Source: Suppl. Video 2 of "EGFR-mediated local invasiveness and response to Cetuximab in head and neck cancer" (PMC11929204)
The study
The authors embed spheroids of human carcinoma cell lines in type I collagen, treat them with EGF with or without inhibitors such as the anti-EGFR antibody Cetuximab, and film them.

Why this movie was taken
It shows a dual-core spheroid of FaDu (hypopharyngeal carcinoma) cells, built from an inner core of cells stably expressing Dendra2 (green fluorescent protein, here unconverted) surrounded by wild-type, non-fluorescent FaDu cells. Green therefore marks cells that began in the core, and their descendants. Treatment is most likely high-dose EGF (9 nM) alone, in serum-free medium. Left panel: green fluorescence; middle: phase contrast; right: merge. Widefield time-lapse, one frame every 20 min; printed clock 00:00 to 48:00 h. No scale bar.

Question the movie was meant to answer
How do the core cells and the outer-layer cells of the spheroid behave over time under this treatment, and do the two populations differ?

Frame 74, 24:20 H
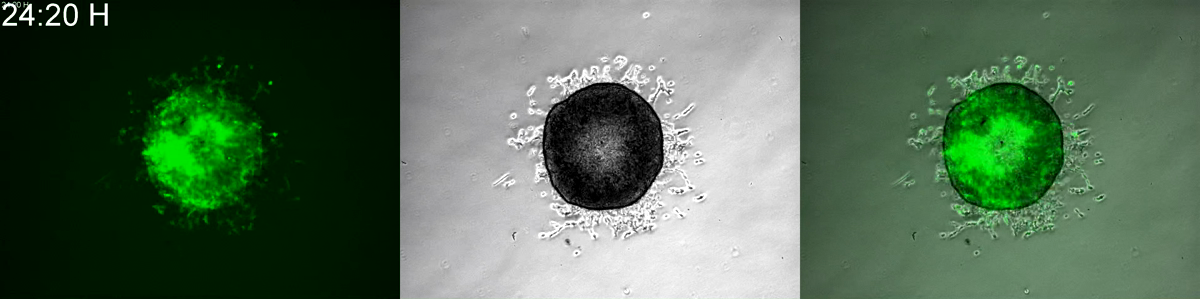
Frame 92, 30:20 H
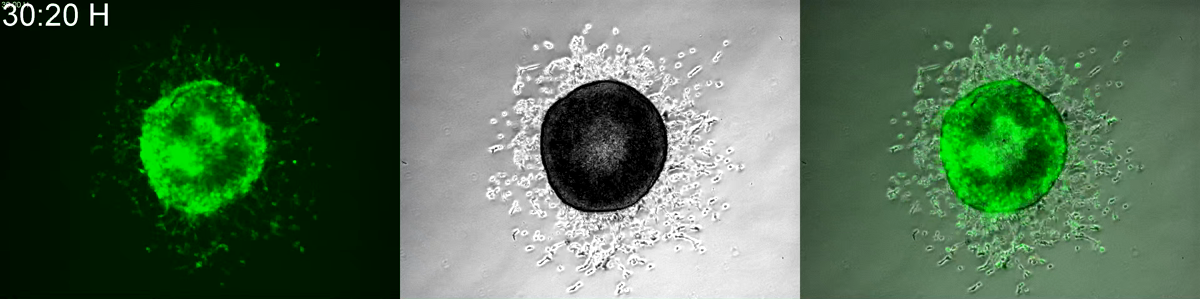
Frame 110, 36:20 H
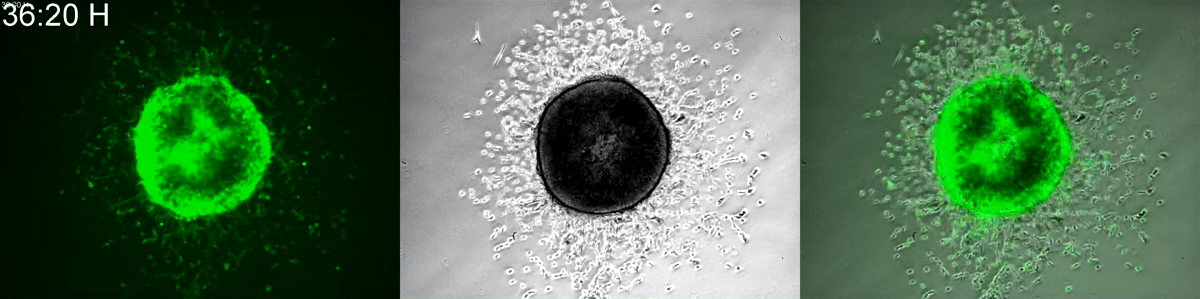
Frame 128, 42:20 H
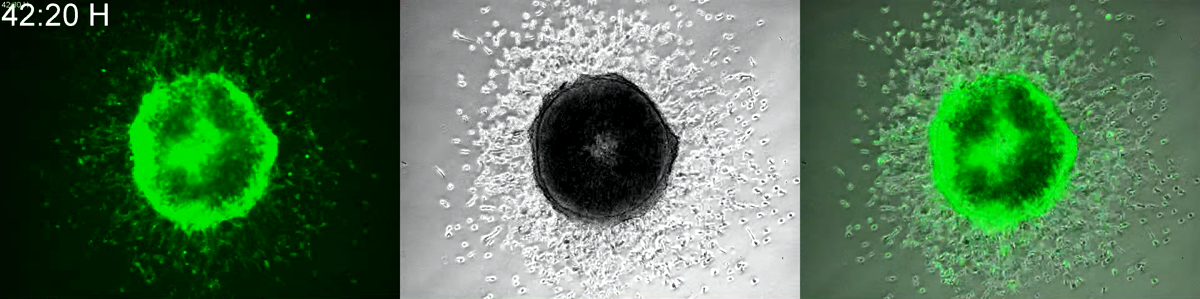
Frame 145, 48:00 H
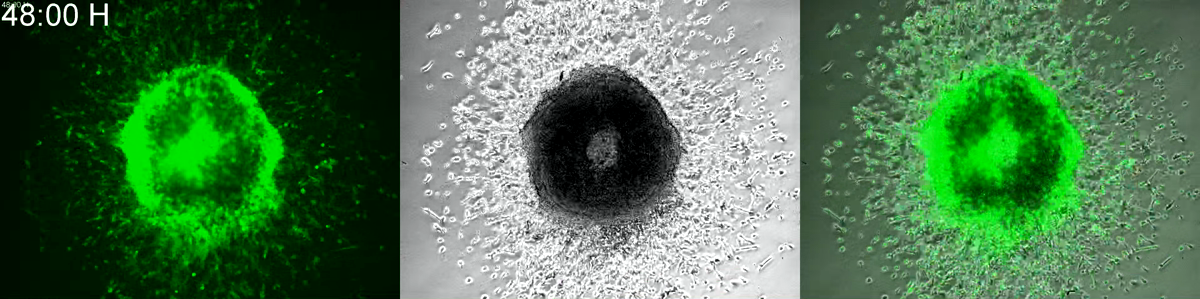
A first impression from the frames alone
Core-derived cells build a surface layer, partly inverting the original layering. Seen: Dendra2 starts as a compact centre, reaches the rim by about 24 h, and forms a nearly continuous, thickening, bright ring from about 28:20, with dimmer zones inside it. Simple scattering or random mixing would not by itself concentrate labelled cells at the rim. Inference: core cells may move outward and be retained there, wild-type shell cells may leave preferentially and expose them, or labelled cells may divide or brighten at the rim. It is also possible that the Dendra2 line and wild-type cells differ in adhesion and sort. The background does not predict an inside-out arrangement.

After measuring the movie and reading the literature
Core cancer cells gather in an outer ring
In the one EGF-treated tumour ball filmed, green label that began in the centre spread through the unlabelled outer layer and built up as a bright ring at the edge by about 36 hours, whereas in the one ball thought to have also received Cetuximab it stayed in the centre.

What cannot be tested here comes first: there is no label swap, no mixed-line spheroid, no 3D cell count and no second EGF spheroid. The claim is therefore about one spheroid, and the cause is open.

That spheroid starts with a compact green core inside a dark wild-type shell. At 12:20 the edge holds almost no green (9 units against 125 midway). By 28:20 every angular sector of the edge is green, and by 36:20 the edge (182) is far brighter than the zone inside it (104), in 89% of sectors. The reader's observation is real and its timing right. Three details need trimming: a green centre persists; the ring did not clearly start beside the dense lobe; and by 48:00 the edge is no brighter than the mid zone in about 3 of 12 sectors.

Is it movement? Green texture drifts outward through the shell at about 0.2-0.5 px per frame while the body's edge barely moves, and parts of the original core footprint dim as the edge brightens. Streaks are visible across the shell, but no cell was tracked. Loss of the outer cells alone would need the edge to recede, and it does not. A modelled uniform ball has no bright rim. In the one spheroid thought to have received Cetuximab, the core stays bright and central and the edge at background. That makes depth attenuation a poor explanation and suggests EGFR dependence, with one spheroid per arm. Supplementary Video 1 adds nothing independent: it shows the same two spheroids.

After about 30 h green rises everywhere and the dim footprint partly refills. That speaks against pure relocation: growth or brighter expression must contribute, and clipping prevents counting.

Why labelled cells gather at the edge is not shown. Wild-type cells begin outermost, but my test of who leaves first did not beat its control. The Dendra2 cells are a separately selected line, and an all-Dendra2 spheroid in Fig. 2A sends out sparse strands, so a more cohesive clone is a serious rival. Widefield images cannot tell a closed surface layer from a ring at one height.

The paper prints the ring in Fig. 1C but writes only that core and peripheral cells invade and that Cetuximab inhibits both. Reversal of layers in mixed aggregates is known in stem cells (PMC7788919), and radial motion in invading fibrosarcoma spheroids. Ten searches found no report of core cells gathering at the surface under EGF. I rate it a well-seen, unremarked new case of a known kind.

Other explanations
1) Wild-type shell leaves and exposes a static core. Against as sole cause: the edge does not recede and green moves outward. As contributor: the leading cells were mostly non-green (24:20: 21% of 19 phase cells 20-40 px out overlap green; displaced-image control 32%, so not significant). About 0.4 as contributor, 0.07 alone.
2) Sorting by line (Dendra2 clone and wild type differ in adhesion or invasiveness). For: separately selected stable line, different invasion look in Fig. 2A. No label swap or mixed spheroid exists to exclude it. About 0.35-0.4 as the main reason for retention.
3) Division or brighter expression at the rim. For: summed green nearly doubles after 30 h. Against as sole cause: rim was at background (7-9) at 12:20 and had to be supplied. About 0.6 as contributor to late thickening.
4) Optical limb effect, focus change, clipping. Against: ball model, bright core in the dark Cetuximab spheroid, phase edge sharp to frame 100. May exaggerate contrast; late focus not fully checked. About 0.1 alone.
5) Transfer of farnesylated Dendra2 membrane or debris to wild-type cells. Not excluded; dark rim in the Cetuximab movie and core depletion make it a poor sole cause. About 0.05.

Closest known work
Nearest: PMC7788919 (opened, keyword passages only): aggregates of wild-type and E-cadherin-deficient mouse ES cells reverse their sorting pattern as they mature, the adhesive cells ending as outer shell. Same: layer reversal in a two-population aggregate. Differs: known adhesion difference, stem cells, no EGF, no collagen, no seeded core. Left as new: a seeded core of the same carcinoma line gathering at the edge under EGF, in 1 spheroid.
PMC4791242 (opened, passages): fibrosarcoma spheroids in collagen; cells more motile and radially directed towards the periphery. No core/shell lineage mark in the passages read.
PMC7455028 (opened, passages): models Dorie et al.; cells and beads flow from rim inward, the opposite direction, no invasion stimulus.
PMC12836854 (opened, passages): FaDu spheroids with GFP inner and mCherry outer layers used as hypoxic/normoxic zones; no inversion in the passages read; no EGF or collagen invasion there.
PMC13684131 (opened, passages): EMT state and assembly order affect tumour-fibroblast layering; different cell types.
PMC6177200 (opened, passages): EGF-driven EMT in head and neck cancer; no core/shell result in the passages returned.
PMC12442610 (not opened, search abstract only): RAB5A unjamming fluidises breast spheroids and makes them spread.

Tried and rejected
Green-positive fraction of halo cells: the displaced-image control gave nearly the same overlap (for example 0.81 vs 0.83 at 42:20), so it cannot say which population invades more. Automatic outlines in the Cetuximab movie failed when phase contrast inverted, replaced by fixed circles. Summed green cannot be read as cell number because of clipping and depth. Debris sharpness as a late focus test was rejected: invading cells probably entered the box (inference). Suppl. Video 1 looked like a replicate but shows the same spheroids. 'Streaks followed across the shell' from my first draft was withdrawn: they were viewed, not tracked. Projection-model ratios in the first draft were corrected from a check.

